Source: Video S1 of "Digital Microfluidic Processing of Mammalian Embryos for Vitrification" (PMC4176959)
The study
The authors build a digital microfluidic chip, which moves liquid droplets over an array of electrodes by applied voltage, to prepare single mouse embryos for vitrification (very fast freezing after bathing in concentrated cryoprotectant).

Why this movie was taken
It shows the chip handling a mouse embryo. Embryos were collected 2.5 days after conception, mostly at the 8-cell stage; 2-cell embryos were used for some volume measurements, and the stage here is not stated. The view is through a microscope from above, with no fluorescent marker. Electrodes are 1 mm × 1 mm with interlocking zigzag edges and 20 µm gaps, arranged as an inverted T; the leg of the T runs to the edge of the top glass slide, where an electrode is half exposed for loading and retrieval. Droplets (culture medium, or vitrification solution with 33% DMSO and 1.0 M sucrose) sit in silicone oil in a gap of about 100 µm. The chip also has a solution reservoir and a waste reservoir. No clock or scale bar is seen in the frames supplied; playback speed and any cuts are not stated.

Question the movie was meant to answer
How do the droplets and the embryo behave on the chip, and where is the embryo over time?

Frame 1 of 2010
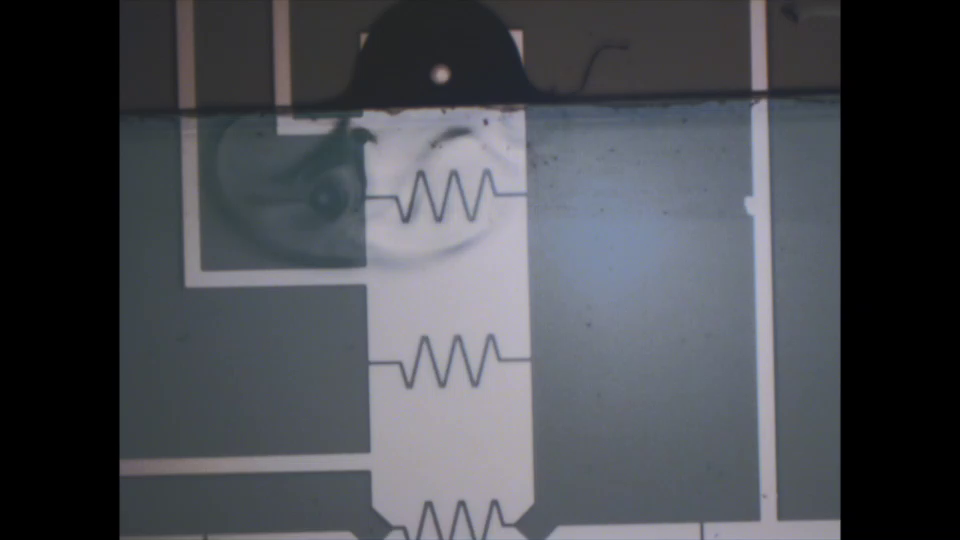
The system is a preimplantation mouse embryo, a small cluster of blastomeres inside the zona pellucida, a glycoprotein shell that lets water and small solutes through. In general, concentrated vitrification solution first draws water out of blastomeres, so they shrink. DMSO then crosses their membranes and water follows it back, while sucrose stays outside and keeps the cells partly dehydrated. This lets them cool to a glass without ice, but long exposure is toxic and fast volume change strains membranes, so the timing of each solution change matters. The chip aims to control that timing by moving the embryo within droplets, wetted onto energised electrodes and surrounded by oil. The movie asks whether the embryo travels with its droplet and can be followed.

The system now appears to be at the loading stage. A dark, domed liquid body, probably a droplet being loaded, sits on the half-exposed electrode against the edge of the top slide, and no clear droplet outline is seen on the electrodes farther along the leg. I cannot identify the embryo. At about 0.1 mm it would span a tenth of an electrode; the bright spot in the dome is near that size but is more likely light reflected or focused by the curved surface. The rounded contours beside the leg are probably oil or liquid on the glass.

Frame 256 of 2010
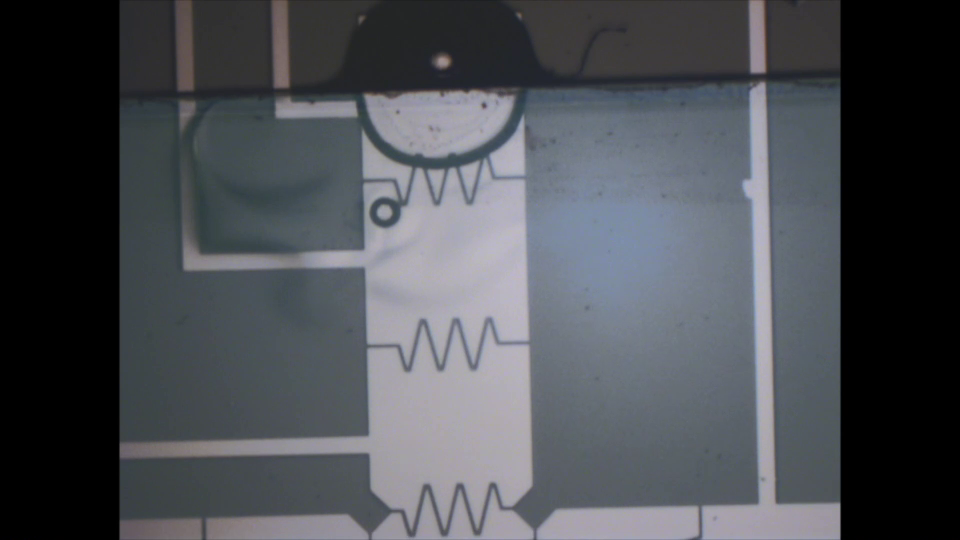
The loading droplet, labelled as the embryo input, is now being drawn beneath the top slide, which should carry the embryo with it because a cleavage-stage embryo cannot swim. The liquid waits for roughly the first 110 frames, then enters in surges with pauses between them, and from about frame 215 rests with its tip about 0.45 mm in, touching the zigzag fingers of the next electrode. It stays about one electrode wide, which fits electrically driven wetting displacing oil, and that overlap is what would let the next electrode pull it onward.

I still cannot find the embryo; it is probably in the opaque dome outside. Because the gap is about one embryo diameter, entry could press on the zona or leave the embryo stranded at the slide edge. The small ring is tempting, because it moves by itself: it slides about 0.4 mm from beside the leg onto it, mostly before any liquid enters. But it lies outside the droplet, is about 0.2 mm wide and has a meniscus-like rim. It is more likely a bubble or a satellite droplet, and its move onto the electrode would suit an aqueous satellite drawn by the voltage. The specks inside the droplet were there before it entered, so they are debris, not blastomeres.

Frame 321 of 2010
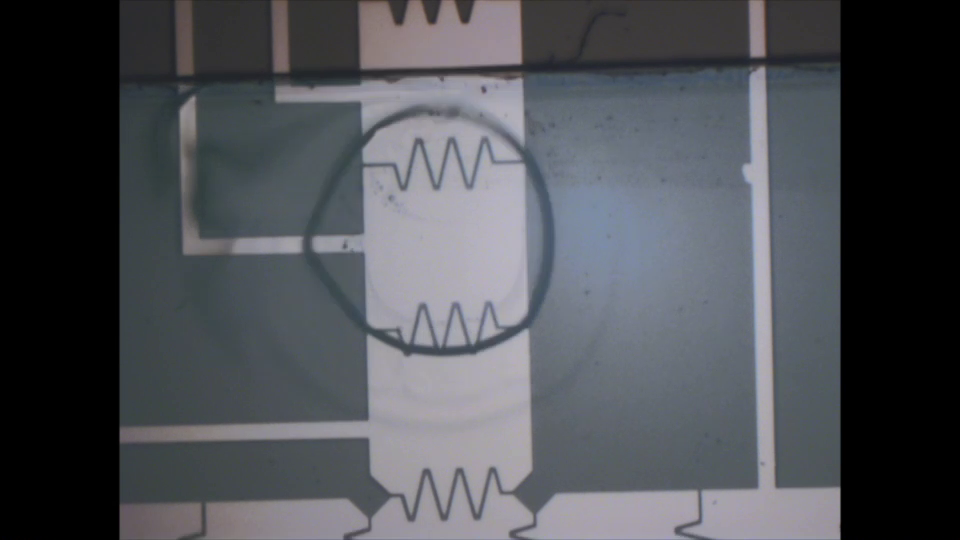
The loading droplet has now passed completely beneath the top slide, so the embryo has probably been carried into the oil-surrounded gap. The front creeps at first, then jumps nearly a full electrode once it overlaps the zigzag fingers, filling the leg as a straight-sided column while the outside dome drains. This fits energised electrodes pulling the liquid inward. The droplet then detaches and rounds up beyond the electrode edges, probably because the voltage dropped and interfacial tension took over.

At about 1.5 mm across, the droplet holds roughly 0.17 µL if the gap is 100 µm, some 300 times an embryo's volume, so the blastomeres' osmotic surroundings are set by the droplet.

I still cannot identify the embryo. The dark specks at the droplet's side look too small, and no embryo-sized body remains at the slide edge. The small ring vanished when the front reached it, favouring a satellite droplet that merged over a bubble.

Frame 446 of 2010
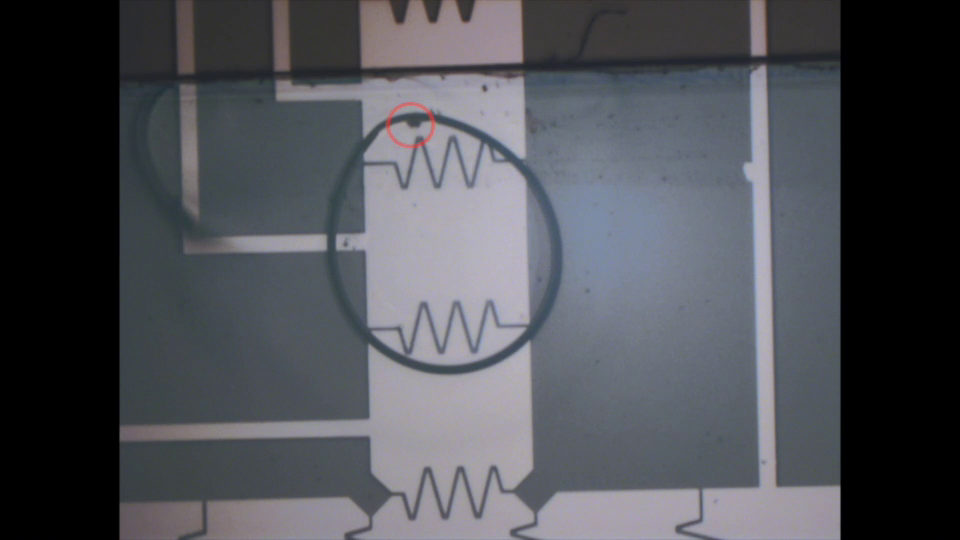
The embryo has entered the chip inside its droplet and now rests against the trailing meniscus, the side facing the slide edge. It is the dark body the authors ring, about 0.1 mm wide, which fits a zona-enclosed mouse embryo. It bulges inward from the oil boundary, so it is probably still bathed by the aqueous droplet.

The embryo moves passively, and in both directions. As the freed droplet is still pulled into a point at one side, the embryo slips about 0.15 mm from near the rear apex down the rear flank and waits there. When the pointed side retracts, it reverses and slides roughly 0.3 mm back along the meniscus to the rear apex, fastest at first and slowing to near rest as the outline settles. Relaxing interfacial tension probably drives internal flow that carries the embryo, while the narrow rim and weak flow there tend to hold it. An embryo at the rear could lag when the droplet next moves.

The embryo was probably hidden in the blurred rear rim in my last note. Individual blastomeres are not resolved, so neither osmotic shrinkage nor compression in the gap can be judged.

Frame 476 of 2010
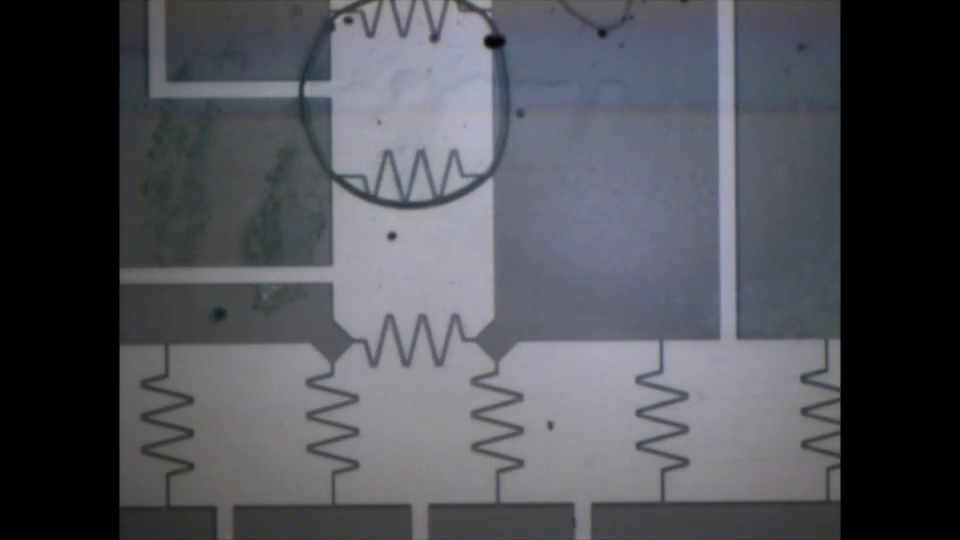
The embryo does not visibly move in this interval. The apparent jump of the droplet is a dissolve to another recording, so it shows neither electrically driven transport nor shrinkage, and the time between the scenes is unknown.

The new scene opens with a droplet at rest in oil on the leg, above the junction with the crossbar. It is about 1.25 mm across, or roughly 0.12 µL in a 100 µm gap, so any embryo inside would still sit in a bath some 200 times its own volume. Its solution is not identified, so I cannot say whether blastomeres here would be osmotically balanced or losing water.

The best embryo candidate is a small dark thickening of the meniscus on the flank nearest the slide, at the leg's edge, because it bulges from the rim as the ringed embryo did in the first recording. A larger body on the opposite flank, about 0.14 × 0.09 mm, is too uniformly opaque for translucent blastomeres and is more likely debris or a bubble. The separate specks lie in oil or on the glass, probably as debris. Whether each body travels when the droplet next moves will separate these readings.

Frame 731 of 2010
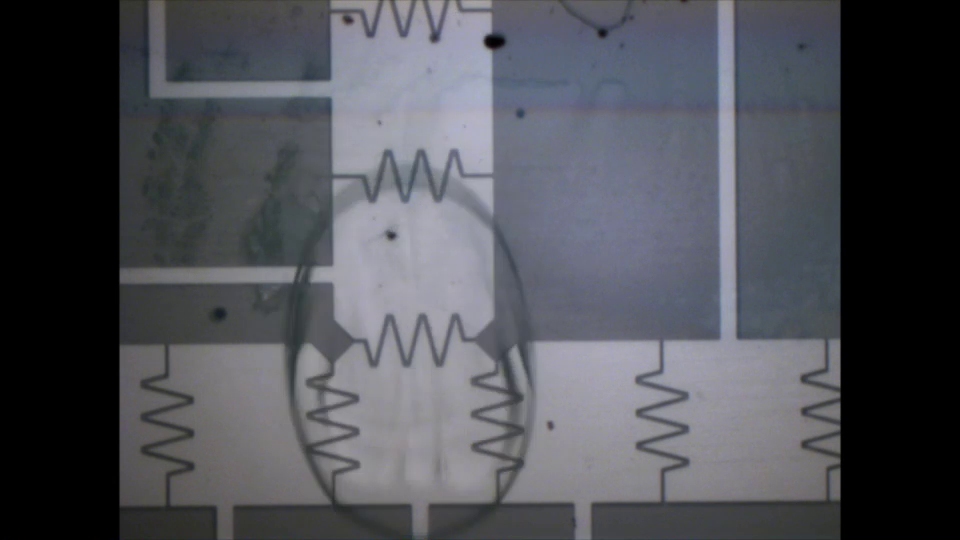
The embryo's droplet has now merged with a second droplet, so its blastomeres are entering a changing bath. The second droplet is dispensed early in the interval: a square-ended finger of liquid advances along the crossbar, still continuous with liquid beyond the view, then closes off and rounds to about 1.25 mm. It probably holds vitrification solution. After a still period it steps to the junction, while the embryo's droplet comes down the leg to meet it. The two press together with a flat contact before joining, so a thin oil film probably had to drain. The joined body runs up the leg and back, and now spans the junction with an area of roughly 2.7 mm², close to the two areas summed.

A sharp internal front survives the first run and then breaks into dark streaks, which probably mark unmixed DMSO–sucrose solution and medium by their refractive index. Diffusion alone would take minutes over a millimetre, so driving the droplet about should speed exposure. Equal volumes would give about 16% DMSO and 0.5 M sucrose, enough to draw water from the blastomeres.

The authors' ring marks the thickening on the flank nearest the slide as the embryo. The opaque body on the other flank stays behind when the droplet leaves, so it is debris or a bubble. I cannot find the embryo in the first moments after merging.

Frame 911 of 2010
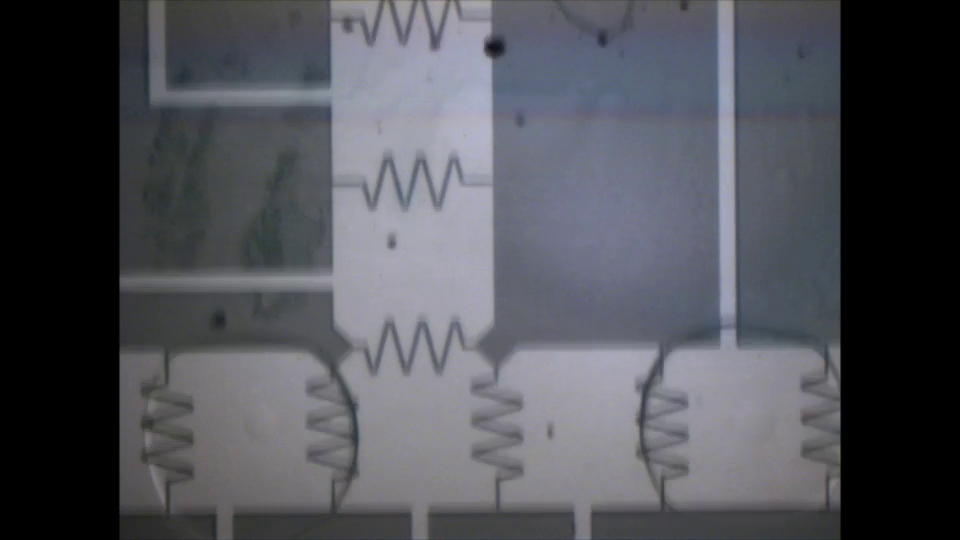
The embryo's bath is stirred and then divided, and the embryo stays with one half. The merged droplet is driven along one arm of the crossbar, then the other, then up the leg and back to the junction. The streaks fade as it moves, which fits shuttling flow blending cryoprotectant into medium, though a clear droplet does not prove uniform concentration.

The embryo shows clearly inside the moving liquid: a dark core about 0.06 mm wide sits off-centre in a thin, paler ring about 0.10–0.11 mm across, while debris of similar size has no such ring. That fits a cell mass inside its zona, and the gap between them probably means that the blastomeres have lost water. An optical fringe remains possible, and there is no view before exposure to compare. The embryo keeps its place on the chip while liquid flows past, until a meniscus reaches it. It later lies at the outer shoulder of one lobe, far from the neck where shear should be greatest.

For splitting, the ends are probably energised while the middle is off. The lobe without the embryo steps one electrode further out, and that draws the neck thin until it breaks. The freed daughter overshoots out of view and returns to that electrode.

Splitting halves the volume without changing concentration, so osmotic stress should persist. In the current frame the embryo is probably at the outer meniscus, but blur hides its outline.

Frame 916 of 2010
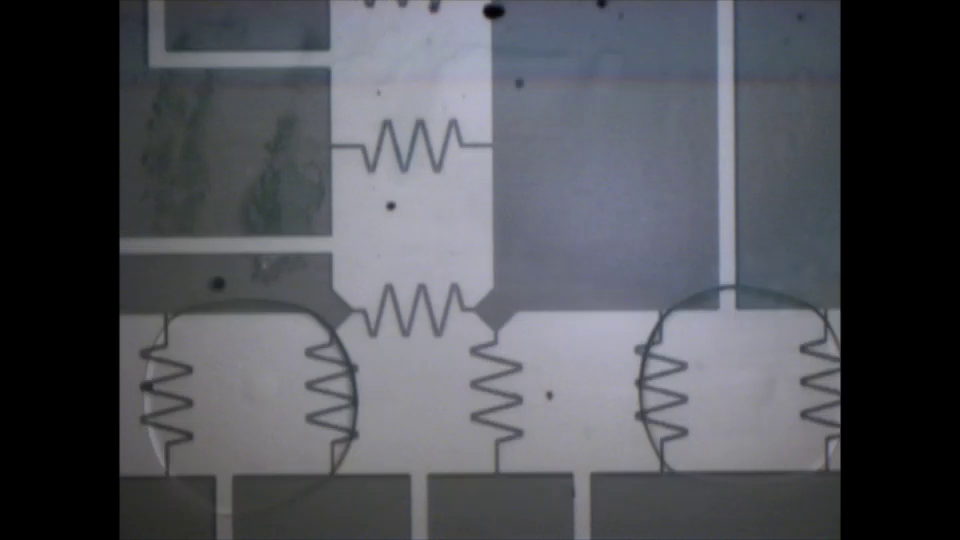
The embryo's bath does not change in this interval. Both daughter droplets keep their places on the crossbar electrodes, and the whole chip shifts together in the view, debris included, so no electrically driven transport has occurred. With the blur gone, each daughter can be measured at about 1.25–1.3 mm across, close to an equal split of the merged droplet. Each should hold about 0.12–0.13 µL, still at the mixed cryoprotectant concentration.

The best embryo candidate remains at the outer meniscus of the daughter nearer the junction, where it has not moved relative to the electrode fingers. It is about 0.06–0.07 mm wide, close to the dark core seen during mixing, but it overlaps a finger tip and its paler ring cannot be made out here. The meniscus crossing a finger tip makes similar dark spots on the other daughter, so this spot alone cannot establish identity or shrinkage. If it is the embryo, it should leave the finger tip when its droplet next moves.

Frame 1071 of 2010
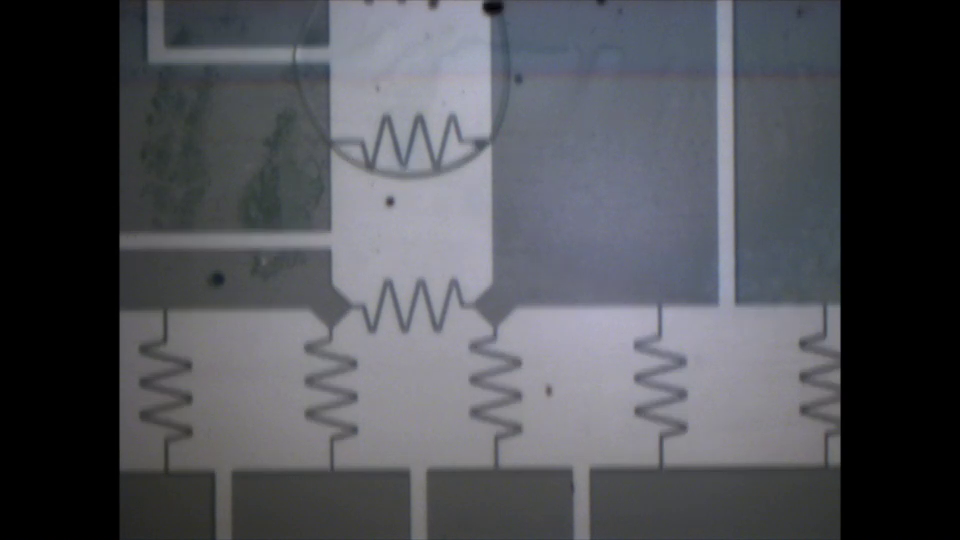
The embryo is kept with its half of the bath while the other half is discarded, so its blastomeres probably remain under the osmotic stress of the mixed solution. Under the caption "Keeping Embryo", the daughter nearer the junction squeezes round the corner and up the leg. The embryo probably starts at its trailing meniscus, but appears just behind the leading cap once the liquid enters the leg. It then stays in place on the chip while the droplet slides over it, until the rear meniscus arrives and sweeps it up to rest inside the lower flank, where the authors ring it. No matching dark spot remains on the finger tip, which supports my earlier candidate. So the oil boundary, more than flow inside the droplet, moves the embryo here and keeps it from being left behind.

Once this droplet is parked, the other daughter crosses the junction and leaves the view along the opposite arm, probably toward waste. Parking the embryo on the leg avoids re-merging and clears the junction for another solution droplet.

The embryo's droplet stays about 1.3 mm across, so its volume is roughly unchanged. In the open part of the leg the embryo's dark core is about 0.065 mm wide with only a faint rim, in keeping with a cell mass that stays small, though its normal size is unknown.

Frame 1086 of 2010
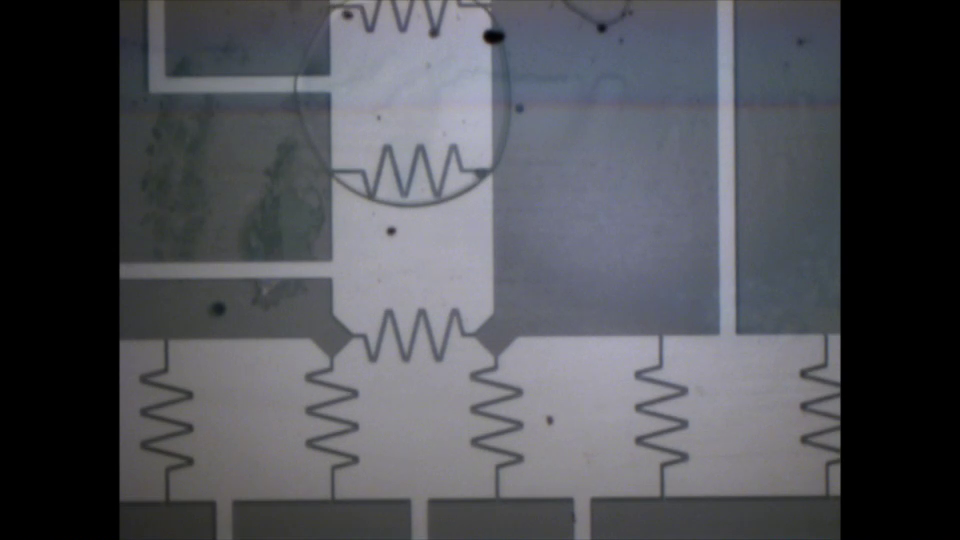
The embryo stays parked with its half of the bath, and no electrically driven transport occurs. The droplet, embryo, electrodes and debris all shift together by about 0.18 mm, quickly at first and then more slowly, so the operator is moving the chip or view, probably to bring more of the leg into sight. The droplet remains about 1.3 mm across with no sign of volume loss, so the blastomeres should still face the same mixed cryoprotectant solution.

The likely embryo keeps its place just inside the droplet's lower flank. The electrode gap's opposite end lacks a matching dark wedge, which supports a body lying there rather than part of the electrode pattern. It looks about 0.08 mm wide, but it overlaps the gap, so neither osmotic shrinkage nor flattening can be judged.

The larger dark body on the droplet's upper flank is the one left behind before the merge, still fixed to the chip, so it is not the embryo.

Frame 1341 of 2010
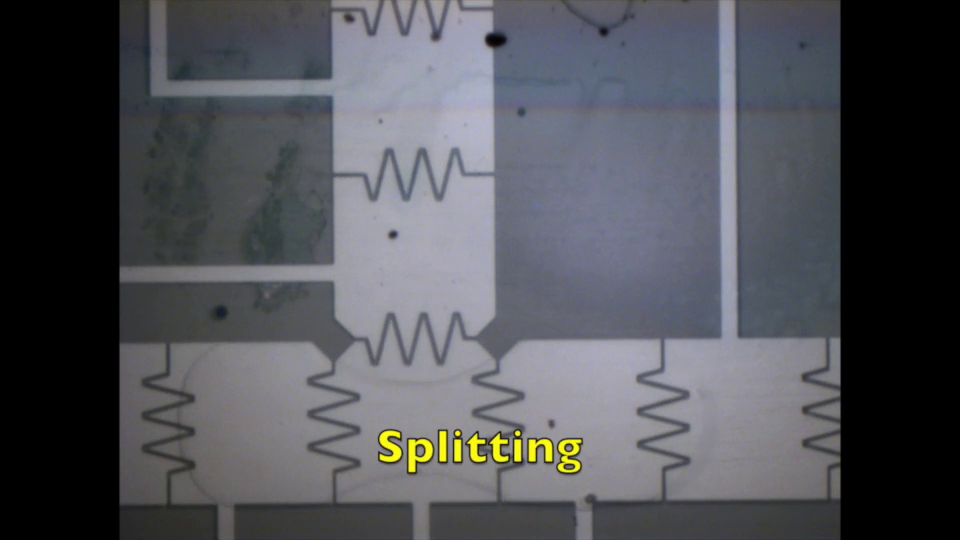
The embryo's bath takes a second cryoprotectant step, and the enriched bath is now being divided. Under the caption "Dispensing", a fresh droplet, probably vitrification solution, advances along the crossbar from beyond the view and rounds to about 1.25 mm while the embryo waits on the leg. It then steps to the junction, presses flat against the embryo's droplet and joins it; streaks appear again in the joined body. This is driven up the leg, along one arm, along the other, up the leg once more and back to the junction. Equal mixing would give about 25% DMSO and 0.75 M sucrose, so the blastomeres should lose more water while DMSO keeps entering, in smaller steps than one direct transfer.

The fresh droplet's dark outline becomes a very faint one after mixing. The mixture's refractive index has probably come close to the oil's, independent evidence of changed composition.

The embryo can be followed for much of this. Its small dark body holds one place at the leg's edge while the liquid first runs up and down past it, then travels to an arm of the crossbar and back to the leg. It ends at the outer rim of one lobe, clear of the thinning neck (now about 0.55 mm wide, unbroken). It is about 0.07–0.08 mm wide, but further shrinkage cannot be judged.

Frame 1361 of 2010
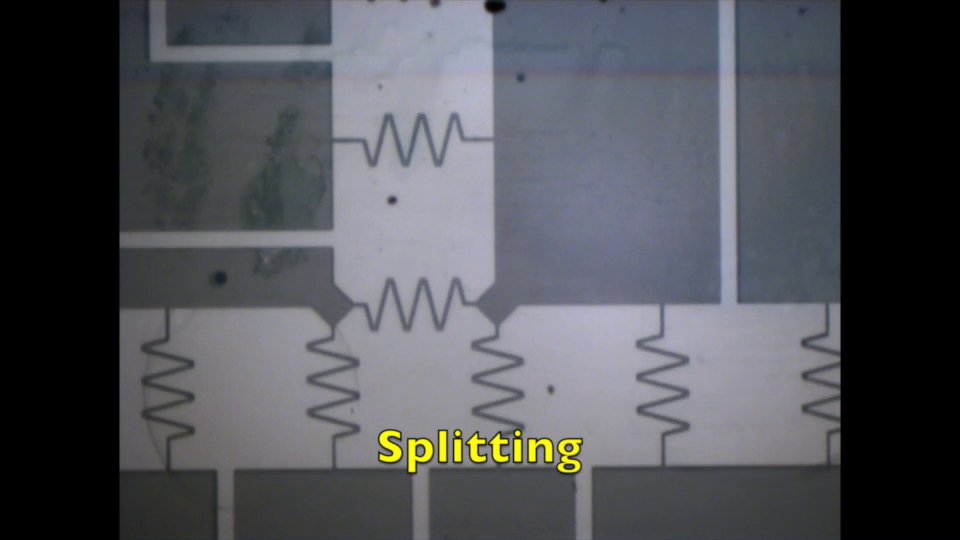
The embryo's twice-enriched bath now separates into two droplets, and the embryo probably leaves the junction with one half. The stretching accelerates first: the lobe carrying the candidate body advances about 0.7–0.9 mm along the crossbar, onto the next electrode. That body travels with it along the outer edge, so it is not fixed debris. The neck then breaks near the junction, and its tail retracts quickly into the opposite daughter. That daughter rounds up to about 1.25 mm and stays put, as interfacial tension would drive once the bridge is gone.

Splitting removes volume without diluting the bath, so the blastomeres should still face roughly 25% DMSO and 0.75 M sucrose if mixing was even. Halving also keeps the droplet small enough for another enrichment step.

After the break I cannot trace the embryo's daughter securely. Its outer meniscus runs past the edge of the view, so it has probably overshot outward, as the freed daughter did in the first split; near index-matching to oil makes it fainter still. The embryo is not visible in the electrode area it left, and neither survival nor shrinkage can be judged.

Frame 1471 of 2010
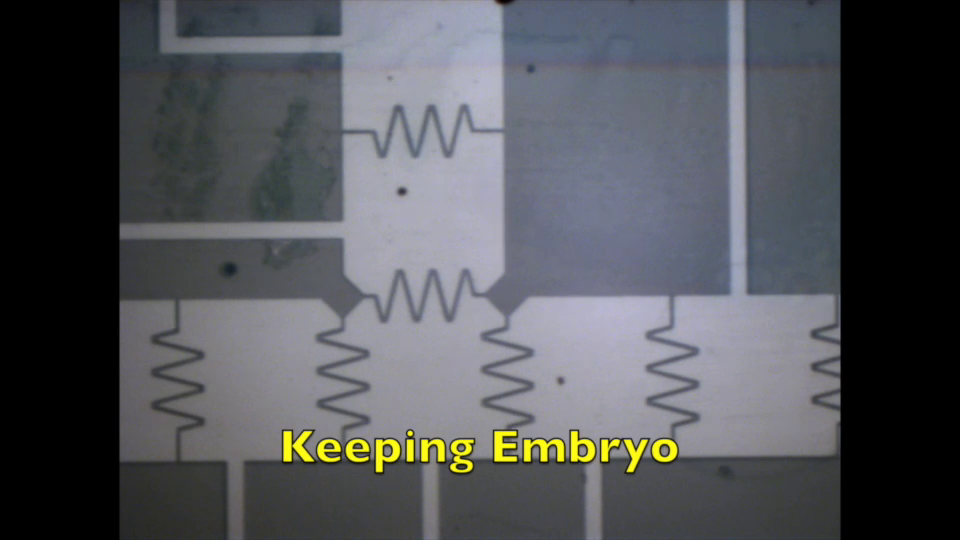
The embryo stays on the chip with one half of its twice-enriched bath, while the other half is discarded. The retained daughter first settles back onto its crossbar electrode at the start of the interval, and a dark body about 0.1 mm wide comes into view with it, just beyond the crossbar's lower edge. A faint meniscus arc runs beside this body, fitting the lower edge of a droplet about 1.25 mm wide. The body arrived with the droplet, so it is my best embryo candidate, replacing the outer-edge position where I lost it.

The retained daughter then rests while the waste daughter, across the junction, leaves. As the caption "Keeping Embryo" fades in, the waste droplet's inner meniscus pulls away from the junction along its own arm, and then it is gone. A speck of about 0.03 mm goes with it, too small to be the embryo. This time the embryo is parked on the crossbar, not on the leg.

Discarding one half does not dilute the other, so osmotic stress on the blastomeres should continue at the same concentration, with the junction cleared for another addition. Shrinkage cannot be judged.

